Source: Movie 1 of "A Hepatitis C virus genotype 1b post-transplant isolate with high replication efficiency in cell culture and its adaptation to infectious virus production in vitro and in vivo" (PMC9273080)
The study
The authors cloned an HCV genome from a liver-transplant patient, passaged it in Huh7-derived human hepatoma cells, and studied how the resulting virus replicates and is transmitted.

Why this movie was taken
It is live imaging of a co-culture assay for virus transmission. HCV-positive "donor" cells (Huh7-Lunet CD81 with MAVS-GFP-NLS, green) are mixed with initially uninfected "recipient" cells (Huh7-Lunet CD81 with MAVS-mCherry-NLS, red). The virus is GLT1cc, the cell-culture version of the isolate. Both reporters are tethered to mitochondria, outside the nucleus, until the HCV NS3/4A protease cuts them; the freed fluorescent protein then goes to the nucleus. So nuclear signal reports infection in that cell, with a delay after virus entry. Single merged panel; one image every 30 min for 72 h, with a printed clock. Scale bar 20 µm. The assay's standard donor:recipient ratio is 1:5; it is not stated separately for this movie.

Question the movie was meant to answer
Does the location of the red reporter change in any recipient cell, when, and where are the green cells relative to it before then?

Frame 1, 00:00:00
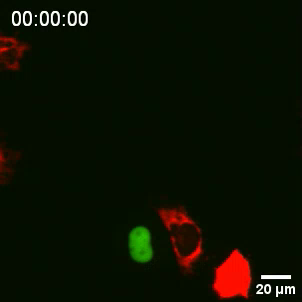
HCV enters a hepatoma cell using CD81 and other receptors, either as free particles or directly from a neighbouring cell. Its RNA is then translated at the ER into a polyprotein, which NS3/4A helps process. In natural infection this protease also cuts the antiviral adaptor MAVS off mitochondria, blunting interferon signalling. The reporters exploit that cut: once released, the NLS carries the fluorescent protein into the nucleus. The co-culture asks whether a recipient acquires protease activity, and where the donors were beforehand.

One donor is already infected: its GFP fills the nucleus, sparing only darker spots that are probably nucleoli, so NS3/4A has freed most of the reporter. Its cytoplasm is therefore nearly invisible, and its true border could reach well beyond the nucleus.

The recipient beside it keeps mCherry in a mitochondrial network around a dark nucleus, so it shows no detectable cleavage, though very recent virus entry would not yet register. The gap of roughly 10 µm from the donor nucleus makes membrane contact plausible but unproven. Two recipients at the field edge also look cytoplasmic, although they are only partly visible. The angular recipient on the far side is saturated throughout, so its reporter location, and hence its infection state, cannot be read.

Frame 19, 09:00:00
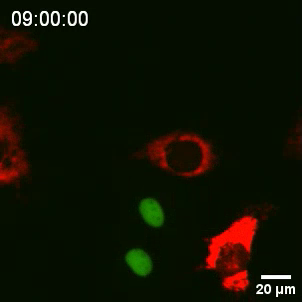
The infected donor divides, so the second GFP-positive nucleus comes from mitosis, not from a new infection. Around 04:30 its nucleolar spots are gone and GFP fills a smooth body more than 20 µm across, as expected if the nuclear envelope has broken down and the freed reporter has spread through a rounded cell. At 05:00 that spread GFP outlines the two separating daughters, and the nearer one lies within about 4 µm of the neighbouring recipient's mCherry. Membrane contact is therefore likely at that moment. By 05:30 two small daughter nuclei have concentrated GFP again, and they then enlarge. This needs only re-import of GFP already cut, not fresh cleavage, though both daughters probably inherit replicating HCV RNA and NS3/4A.

The neighbouring recipient crawls roughly 55 µm, briefly abutting the bright recipient on the way. It stays about 12–14 µm from the closer daughter nucleus until 07:00 and is about 20 µm away by 09:00, yet its own nucleus remains dark. Cleavage is still undetectable, whether or not virus has entered.

The bright recipient has spread and can now be read: mCherry is strongest around a dimmer, mottled nuclear area, so its reporter also appears mainly cytoplasmic.

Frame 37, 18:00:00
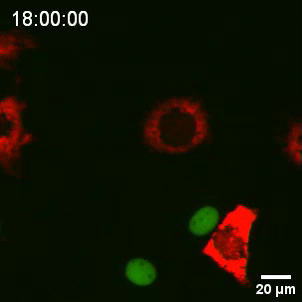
One infected daughter crawls away from its sister and settles against the bright recipient, so close donor-recipient apposition begins here. Its GFP-filled nucleus travels about 35 µm, mostly by 13:30, then stays beside the recipient, ending within a few micrometres of the mCherry edge. Because donor cytoplasm must surround that nucleus, membrane contact or overlap is very likely, though the membranes are unseen. Direct transfer thus becomes possible, but free virus could also reach this cell.

The bright recipient keeps mCherry outside a dimmer nucleus; the shifting mottling there is probably mitochondria above or below it, not imported reporter. With several hours of apposition, absence of cleavage is uninformative, since entry, translation and NS3/4A accumulation take time.

The other recipient, the one that lay against the dividing donor, moves away, its gap from the nearest donor nucleus widening from about 20 µm to nearly 40 µm. Its mitochondria ring a still-dark nucleus, so its earlier proximity has produced no detectable cleavage yet.

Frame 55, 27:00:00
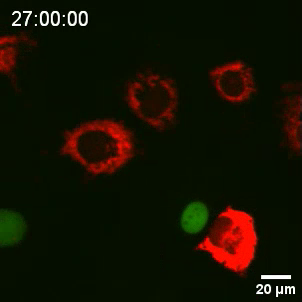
The central recipient, the one that earlier lay against the dividing donor, now divides itself, and both daughters emerge without detectable NS3/4A cleavage. Its mCherry has split into two masses by 19:30, and by 22:30 each daughter has mitochondria ringing a dark nucleus. The donor's division showed that already-freed NLS reporter re-enters rebuilt nuclei, so their darkness argues against a substantial cleaved pool, though not against virus that entered too recently to register. During division, a faint mCherry extension comes within roughly 10 µm of the donor nucleus, making brief contact possible before the daughters move to about 50 and 70 µm from it.

The bright recipient remains against one donor, now for some 13 hours. A smooth, dim area facing the donor is probably its nucleus, partly overlaid by mitochondria. mCherry is still mainly cytoplasmic, although saturation could hide slight import. Prolonged apposition favours transfer but does not demonstrate it.

The other donor daughter leaves the field. The GFP-positive nucleus now at the opposite edge belongs to a different donor that crawled in, not to a newly infected cell. It keeps a nucleolar spot until 26:30, then appears larger and smooth at 27:00, so it may be entering mitosis. A peripheral recipient also migrates inward, its nucleus clearly dark.

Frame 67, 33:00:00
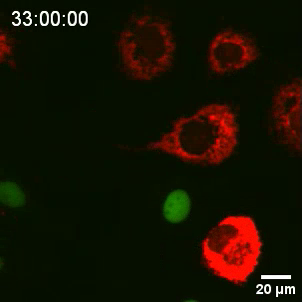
A second donor divides at the field edge, so the extra GFP-positive nucleus there is not a new infection. Its smooth GFP body separates into two by 27:30. By 28:00 the signal has faded into two dim patches with a faint haze around them, probably freed GFP spread through the re-flattening daughters. GFP then gathers into two small nuclei, as expected for re-import of reporter already cut. The haze reaches well beyond those nuclei, a reminder that a donor's unseen cytoplasm can extend far past its GFP signal.

The bright recipient and its donor separate. The donor nucleus withdraws about 14 µm, mostly after 29:00, opening a gap of roughly 15 µm; the recipient retracts the mCherry process on that side. Its dim oval nucleus is now clearer and shows no obvious import after the long apposition, although this does not exclude transferred virus still below the detection threshold.

The recipient that came in from the periphery crawls on, about 65 µm in all, trailing a thin tail, to within roughly 20 µm of that donor nucleus. The two recipient daughters stay above it, more than 70 µm from the donor. All three cells keep dark nuclei. The recipient entering opposite shows a smooth mCherry patch, possibly nuclear, but is too cut off to judge.

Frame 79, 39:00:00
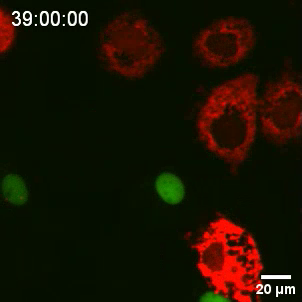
One recipient now probably shows the first NS3/4A activity: in the left cell of the upper pair, mCherry gradually fills the once-dark nucleus from about 35:00. Its nuclear signal roughly doubles by 39:00 and nearly matches the mitochondria, while its sister's nucleus stays level. That makes a simple focus shift less likely, though continued gain is needed. This cell is a daughter, born at about 19:30, of the recipient that lay within about 4 µm of the dividing donor at 05:00. If virus passed then, some 30 h separate contact from visible release; later entry from free virus is not excluded. The two donor nuclei in view nearest it are now roughly 100 and 120 µm away.

The edge recipient, now better seen, also has a smooth, partly filled nuclear area, raising the suspicion of import. Its new neighbour, the migrating recipient, retracts its tail and moves away from the donor with its nucleus still dark.

The bright recipient keeps a dim nucleus while mCherry-free spaces enlarge in its cytoplasm, perhaps vacuoles; their cause is unknown. Another donor moves up against it. A recipient at the opposite edge abruptly becomes bright and smooth, possibly by mitotic rounding, so its infection state is unreadable.

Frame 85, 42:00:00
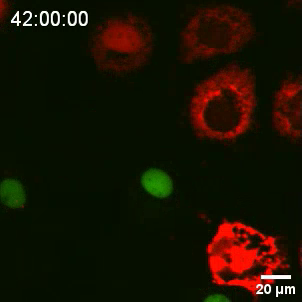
The recipient suspected of NS3/4A activity now shows convincing reporter release, the clearest sign so far that HCV has established infection in a recipient. Its nucleus matches the cytoplasm at about 40:00, overtakes it by 41:00, and by 42:00 is the brightest part of the cell while the mitochondrial mCherry fades. That continued shift makes focus drift an unlikely explanation, especially as its sister and the other near neighbour keep dark nuclei. Both sisters came from the recipient that neared the donor early on, so that encounter alone does not explain why only one releases reporter. The nearest donor nucleus is still about 100 µm away, but virus must have entered earlier, so the route stays open.

The edge recipient does not follow: its visible nuclear area remains dimmer than its mitochondria and gains nothing before it slips partly out of view, weakening the earlier suspicion of import.

The bright recipient stays vacuolated and mobile. One donor nucleus comes within about 12 µm around 40:00–40:30, then the gap widens to nearly 40 µm as the recipient retracts. A second donor nucleus, below it, stays within about 1–6 µm throughout, so likely contact continues. The recipient's nucleus stays dim until mitochondria partly obscure it at 42:00, so cleavage there is unproven.

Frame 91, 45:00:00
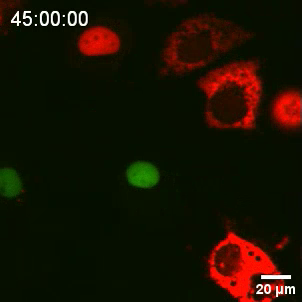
The newly infected recipient nearly completes reporter release: mCherry now fills its nucleus, leaving dark spots that are probably nucleoli, while its mitochondrial signal fades to a faint halo. It has reached the donors' pattern about 10 h after import first showed, as expected if NS3/4A now cuts most of the reporter. This strengthens the case for established infection but says nothing new about the route of entry.

The recipient at the far edge is probably rounding for mitosis rather than importing reporter. It still ringed a dark nucleus at 43:30, then abruptly brightened and contracted into a body about 25 µm across with a dimmer centre, much faster than the gradual nuclear filling.

The bright recipient's vacuole-like spaces partly close, and its clearly dim nucleus argues against substantial cleavage. A donor lay about 10 µm below it before leaving view, so new contact was possible. The upper pair's nuclei stay dark.

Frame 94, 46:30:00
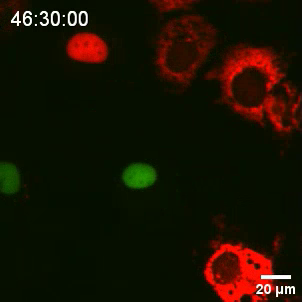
The edge recipient completes mitosis, confirming that its sudden rounding was division and not NS3/4A activity. It stays round through 45:30, and by 46:00 its mCherry has split into two smaller masses. By 46:30 these flatten into irregular mitochondrial strands around darker spaces, as expected when daughters re-adhere and spread. No filled nucleus stands out, but the tangle near the field edge hides where the new nuclei lie, so low-level import cannot be excluded.

One daughter lands on the neighbouring recipient of the upper pair. The mCherry over part of that cell's nucleus at 46:00 is therefore probably overlap, since the nucleus is uniformly dark again by 46:30; import would hardly reverse so fast. Both upper-pair nuclei still show no cleavage.

The infected recipient keeps its mCherry nuclear while crawling nearly 10 µm, its nearest visible donor nucleus still about 90 µm away. The bright, vacuolated recipient's nucleus remains dim, so the possible donor contact before 45:00 has produced no detectable release.

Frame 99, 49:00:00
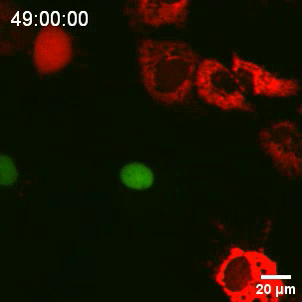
Two recipients enter division in opposite reporter states. In the right-hand cell of the upper pair, mitochondrial mCherry brightens as the cell contracts at 48:00, leaving a dark centre of about 14 µm, probably the chromosome and spindle region that mitochondria cannot enter. It splits by 48:30, and at 49:00 both daughters have mitochondria around dark nuclei, so they show no detectable NS3/4A cleavage.

The infected recipient keeps nucleolar spots until 48:30, then mCherry abruptly fills a smooth, dimmer body about 24 by 31 µm. This resembles the donors' mitoses: the nuclear envelope has probably broken down, letting freed reporter spread through the rounded cell. It is not reversal of infection, since mCherry does not return to mitochondria. Two refilled daughter nuclei would confirm division, and that infection has not blocked it.

The earlier edge daughter moves away and shows a dark nuclear area, making import there unlikely. The bright recipient's nucleus also stays dim, with the central donor nearly stationary.

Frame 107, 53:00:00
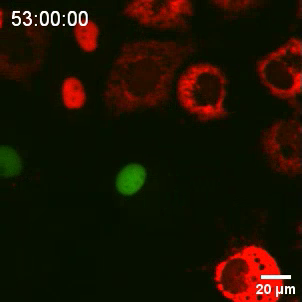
The infected recipient completes mitosis, confirming that HCV protease activity has not stopped it dividing. Its freed mCherry still fills one rounded body at 49:30. By 50:30 it is concentrated in two small nuclei, which then enlarge to about 16 by 21 µm and regain probable nucleolar spots. Re-import of mCherry already cut explains this, so the second positive nucleus is not a new infection. No mitochondrial network reappears in either daughter, consistent with both inheriting active NS3/4A.

The daughters move to nearly 40 µm apart. The lower one ends about 65 µm from both donor nuclei and roughly 13 µm from the mCherry edge of the left upper-pair recipient, which has crawled toward it. Infected recipients could therefore now act as sources too. That neighbour's cytoplasm dims without nuclear gain, so flattening or defocus is likelier than cleavage.

The uninfected daughters on the right separate by about 20 µm, their nuclei staying dark within mitochondrial rings. The bright recipient's nucleus also remains dim.

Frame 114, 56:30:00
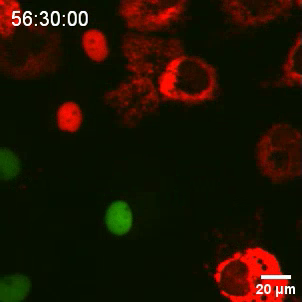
The left recipient of the upper pair enters mitosis without detectable NS3/4A activity. It stays flat around a large, dim nucleus until 55:30, then contracts by 56:00 and its mitochondrial mCherry brightens around a dark centre roughly 16 by 20 µm. Freed reporter should spread into that space once the nuclear envelope breaks down, as in the infected cells' divisions, so its darkness argues against much cleavage. Brightening on contraction also supports flattening as the cause of its earlier dimming. By 56:30 the mitochondria form two masses, but neither daughter nucleus can be judged yet.

Before dividing, this cell's mCherry came within about 10 µm of the lower infected daughter's nucleus, so contact was plausible. Both infected daughters retain nuclear mCherry and separate to about 50 µm. The right-hand neighbour presses against the dividing cell, its nucleus still dark.

The central donor crawls about 27 µm away from the upper recipients, while another donor enters at the edge. The bright recipient's nucleus remains dim.

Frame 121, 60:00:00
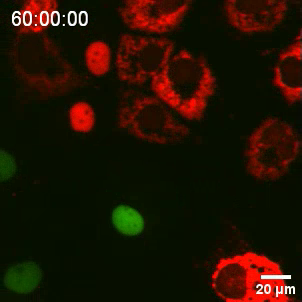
The recent division yields two daughters without detectable NS3/4A cleavage. By 57:00 each has mitochondrial mCherry around a dark nuclear area. Through 60:00 the cells flatten and their networks sharpen while both nuclei stay dark. Already-freed reporter refilled the infected cell's daughter nuclei as they re-formed, so this supports little or no cleaved pool in the parent, though very recent virus entry would not register.

The infected daughters draw back to about 40 µm apart and keep mCherry in their nuclei. The upper nucleus now lies roughly 5 µm from the mCherry edge of one new daughter. On its other side, a dim recipient with a dark nucleus extends toward it. Membrane contact is likely, so infected recipients are placed to pass virus on, but no neighbour shows import.

The central donor barely moves. The bright recipient's nucleus stays dim. The recipient above it shows a smooth, faintly red-reporter-positive area beside a darker one, but without progressive gain this is not evidence of cleavage.

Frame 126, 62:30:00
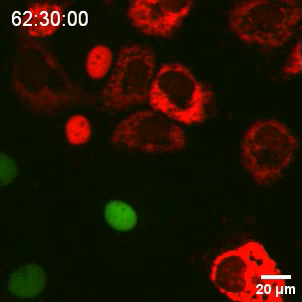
No new recipient shows reporter release, so the infected cell and its two daughters remain the only convincing NS3/4A-positive recipients. Both daughters keep mCherry in their nuclei, with probable nucleolar spots and no mitochondrial network, as expected if the protease stays active. They separate from about 40 to 47 µm.

One uninfected daughter elongates beside the upper infected nucleus, still within about 5 µm, and pushes cytoplasm between the two infected nuclei. The dim recipient opposite extends a process to nearly meet it there. Since infected cytoplasm, unseen with this reporter, probably occupies some of that space, both cells may touch infected membranes. The uninfected daughters' mitochondrial mCherry becomes fainter and more diffuse, but their nuclei gain none, so continued spreading or a focus change is likelier than cleavage. Recent virus entry would still be silent.

The recipient above the bright one now shows a dim nuclear area within its mitochondrial ring, weakening any suspicion of import. The bright recipient's nucleus also stays dim.

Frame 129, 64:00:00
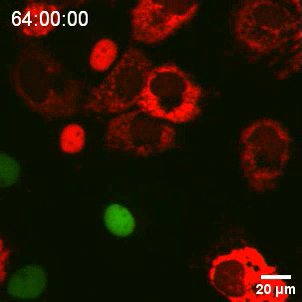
HCV protease activity stays confined to the one infected lineage, while its daughters separate and uninfected cells fill the space between them. Both daughters keep mCherry in their nuclei and are now nearly 60 µm apart, up from 47 µm. The uninfected daughter beside the upper one pushes a wedge of mitochondria-containing cytoplasm into the gap. Its tip meets the edge of the dim recipient opposite and comes within about 15 µm of the lower infected nucleus. This cell may therefore touch both infected siblings, whose cytoplasm is unseen. Its nucleus and its sister's remain dark, so any virus passed on in recent hours is still below detection.

The brighter recipient pressed against them has a faintly mCherry-positive nucleus above a darker, mitochondria-free space. That nuclear signal is steady, so it is probably out-of-focus mitochondrial light rather than import.

A new recipient enters within a few micrometres of a donor nucleus, creating another possible contact, but its own nucleus cannot be judged. The bright, vacuolated recipient's nucleus stays dim.

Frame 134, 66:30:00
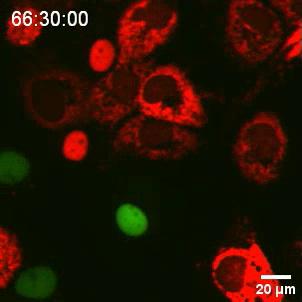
HCV protease activity is still clearly detectable only in the one infected lineage, but another uninfected recipient now moves in against it. The recipient above the cluster sends mitochondria-filled cytoplasm down beside the upper infected daughter, closing the gap to that nucleus from about 10 µm to 2–3 µm, and by 66:30 it also meets the uninfected daughter below. Cytoplasm must surround the infected nucleus, so membrane contact or overlap is very likely, though the membranes are unseen. The dim recipient crawls inward by about 10 µm, mostly after 65:30, and remains near both infected siblings.

The nuclei of these neighbours stay dim. In the uninfected daughter, which has lain about 5 µm from the upper infected nucleus since about 57:30, nuclear mCherry creeps slightly above that of its own sister by 66:30, after the two were equal at 64:00. The difference is too small to call cleavage. Silence elsewhere is not proof of no transfer, because entry, translation and NS3/4A build-up precede reporter release. Both infected nuclei stay filled and about 60 µm apart.

The recipient entering beside a donor shows patchy, mitochondria-like mCherry, but its nucleus still cannot be identified. The bright, vacuolated recipient's nucleus remains dim.

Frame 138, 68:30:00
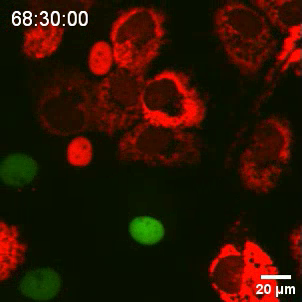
A neighbour of the infected siblings may be starting to release reporter, while other uninfected recipients close in on both. In the uninfected daughter beside the upper infected sibling, nuclear mCherry rises by roughly a fifth from 66:30 to 68:30 and is now about 40% above its sister's, which stays level. The nucleus is smooth but still no brighter than its own mitochondria, so this could be early NS3/4A cleavage or only a change of thickness or focus.

The upper recipient crawls along the upper infected nucleus until its mitochondria nearly touch it, and its own nucleus, now wholly in view, is clearly dim within the mitochondrial ring. The dim recipient moves about 12 µm toward the lower sibling, bringing its mCherry edge within a few micrometres of that nucleus by 68:00–68:30. Contact with unseen infected cytoplasm is therefore likely for both, but with so few hours since the closest approaches, their dim nuclei do not exclude virus entry.

A patchy recipient enters from the corner and approaches the upper infected nucleus to about 17 µm. Its mitochondrial texture gives no sign of import, though its nucleus cannot be identified.

The central donor drifts about 12 µm, narrowing its gap to the bright, vacuolated recipient from roughly 50 to 36 µm. That recipient's nucleus stays dim, so it still shows no substantial cleavage.

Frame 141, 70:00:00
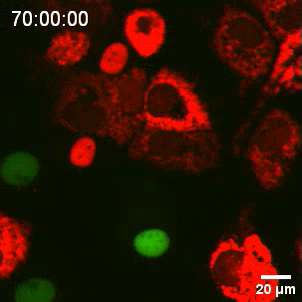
One neighbour of the infected lineage is now probably starting NS3/4A cleavage. In the uninfected daughter lying beside the upper infected sibling, the nucleus keeps filling with smooth mCherry, a gain that began at about 66:00–67:00, and by 70:00 it matches its own mitochondria. The first infected recipient began this way. Its sister's nucleus stays level in the same focal plane, and the dim recipient next to it keeps a nucleus darker than its cytoplasm, so a general focus shift is unlikely. The cell had lain about 5 µm from the infected sibling's nucleus for some 9 h before the gain, which makes that sibling a plausible source. The nearest visible donor nuclei are roughly 90 µm or more from its nucleus, though free virus or entry before the last division is not excluded.

The upper recipient probably enters mitosis. It still has mitochondria around a dim nucleus at 69:30, touching the upper infected nucleus, then by 70:00 contracts into a bright body with a dark centre of about 11 µm. That darkness argues against much freed reporter.

The patchy corner recipient crawls to about 7 µm from the upper infected nucleus, its infection state unreadable. The bright, vacuolated recipient's nucleus stays dim as the central donor approaches to about 28 µm.

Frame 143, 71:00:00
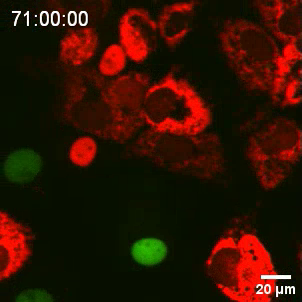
The upper recipient completes mitosis, and its daughters show no detectable NS3/4A cleavage. Its mCherry splits into two masses by 70:30, and by 71:00 each has mitochondria around a dark nuclear area. Reporter already freed should have refilled those nuclei, as it did in the infected lineage, so the parent held little or no cleaved pool. One daughter's mitochondria press against the upper infected nucleus, so likely contact with infected cytoplasm continues after division, and very recent entry would still be silent.

The suspected new infection holds up: the neighbour's nucleus stays smoothly filled, is slightly brighter, and about matches its mitochondria, while its sister's nucleus stays level. Several hours of steady gain favour early import over flicker, but the nucleus has not clearly overtaken the cytoplasm, the step that made the first infection convincing. The dim recipient beside it brightens somewhat overall, its nucleus still darker than its cytoplasm, so it gives no sign of cleavage.

The corner recipient crawls to within 2–3 µm of the upper infected nucleus, still unreadable. The bright, vacuolated recipient's nucleus stays dim, its gap from the central donor nearly unchanged.

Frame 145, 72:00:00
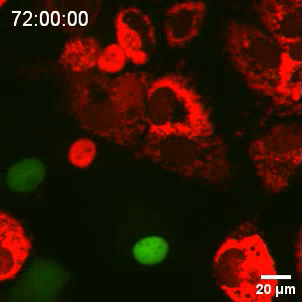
The suspected second infection becomes convincing as the movie ends. In the neighbour of the upper infected sibling, nuclear mCherry climbs sharply after 71:00 and by 72:00 is about 1.5 times as bright as its own cytoplasm. This is the crossover that preceded full reporter release in the first infected recipient. The nucleus has more than tripled in brightness since 60:00 while its sister's has barely changed since 64:00, so a focus change cannot easily explain it and NS3/4A activity is very likely. Much reporter still remains on the mitochondria, so release is incomplete. The adjacent dim recipient brightens in both compartments, but its nucleus stays below its cytoplasm, so import there is not shown.

Both infected siblings keep nuclear mCherry. The corner recipient and one new daughter now touch or overlap the upper sibling's nucleus. The daughters' own nuclei stay dark, and the bright, vacuolated recipient's nucleus remains dim.

The edge donor's GFP abruptly spreads by 72:00 into a dim, blurred body over 30 µm wide, probably nuclear envelope breakdown in a rounding cell; defocus is possible.

Over 72 h, two recipients therefore release reporter. The first had no donor nucleus within about 100 µm at release, but descends from a recipient that nearly touched a dividing donor at 05:00. The second, a daughter of the first one's sister, lay beside the infected siblings, which fits local spread without proving the route.

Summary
HCV transmission becomes visible here only after a recipient has made enough NS3/4A to cut its MAVS reporter from mitochondria, so nuclear mCherry lags entry. Donors already carry nuclear GFP at 00:00. One divides at 04:30–05:30, bringing a daughter within about 4 µm of a recipient that still has a dark nucleus. That recipient crawls away and divides at about 19:30. One of its daughters fills its nucleus gradually from about 35:00, overtakes its cytoplasm at 40:00–41:00 and holds nearly all the reporter by 45:00, the donors' pattern. This cell divides around 49:00–50:30, and both daughters re-import the freed mCherry, so the second positive nucleus is inherited rather than newly infected. Several other recipients divide without detectable cleavage, including its sister at 56:00. From about 57:30 one of the sister's daughters lies beside an infected sibling. Its nucleus gains mCherry from about 66:00–67:00 and exceeds its cytoplasm about 1.5-fold by 72:00, a second, very likely infection. Infection therefore spread rarely, while division expanded it.

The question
Largely answered for when and where; not for route. mCherry clearly relocates in one recipient: import starts near 35:00, crosses over at 40:00–41:00 and is nearly complete by 45:00. At 39:00 the nearest donor nuclei in view are about 100 and 120 µm away, so no donor is evidently touching it then. Followed back through every half-hour frame, however, the cell descends from the recipient that began about 10 µm from a donor nucleus, came within about 4 µm of the dividing donor at 05:00, and stayed within about 20 µm until 09:00. The simplest reading is that virus passed locally and the infected cell then migrated away, roughly 30 h before release. In other Huh7 infections, new HCV RNA accumulates from about 9 h and progeny virus appears at about 18 h [PMC8310333], so an earlier entry is reasonable, but the reporter's own lag is not measured here. The sister shares that contact yet stays dark through its division at 56:00, donor cytoplasm is mostly unseen, and free virus or donors outside the field could also have supplied the infection. The second positive cell adjoins infected recipients, with donor nuclei about 90 µm away. Cell-to-cell transfer fits both, but is not proven.

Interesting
1. Infected cells keep dividing and moving. Division may multiply infected cells without transmission, and migration can carry a cell far from its likely source, so end-point counts or distances could mislead about infection events and route. I am confident of the divisions and the trace, but inheritance of replicating RNA is inferred. Lineage tracking with viral RNA FISH or NS5A staining of sister cells would test it.

2. The bright, vacuolated recipient keeps a dim nucleus to 72:00 despite roughly 15 h beside one donor from 13:30 and several more hours within 1–7 µm of another from about 38:00 to 43:00. It may have escaped entry, may restrict HCV, or its abundant reporter may outlast NS3/4A. The absence of substantial release is fairly certain; the cause is not. NS5A and CD81 staining, and comparing sorted high- and low-reporter cells, would separate these.

3. The second positive recipient lay about 5 µm from an infected sibling's nucleus for about 9 h before nuclear gain, suggesting onward spread from a new infection. Confidence in cleavage is fairly high; confidence in the source is moderate, since both positive cells share an ancestor that met the donor and late release of virus acquired then cannot be ruled out. Longer imaging with neutralising anti-E2 antibody, and with CD81- or claudin-1-blocked recipients, would test it; claudin-1, occludin and CD81 were each needed for both routes in another Huh7.5 reporter system [PMC4352851].

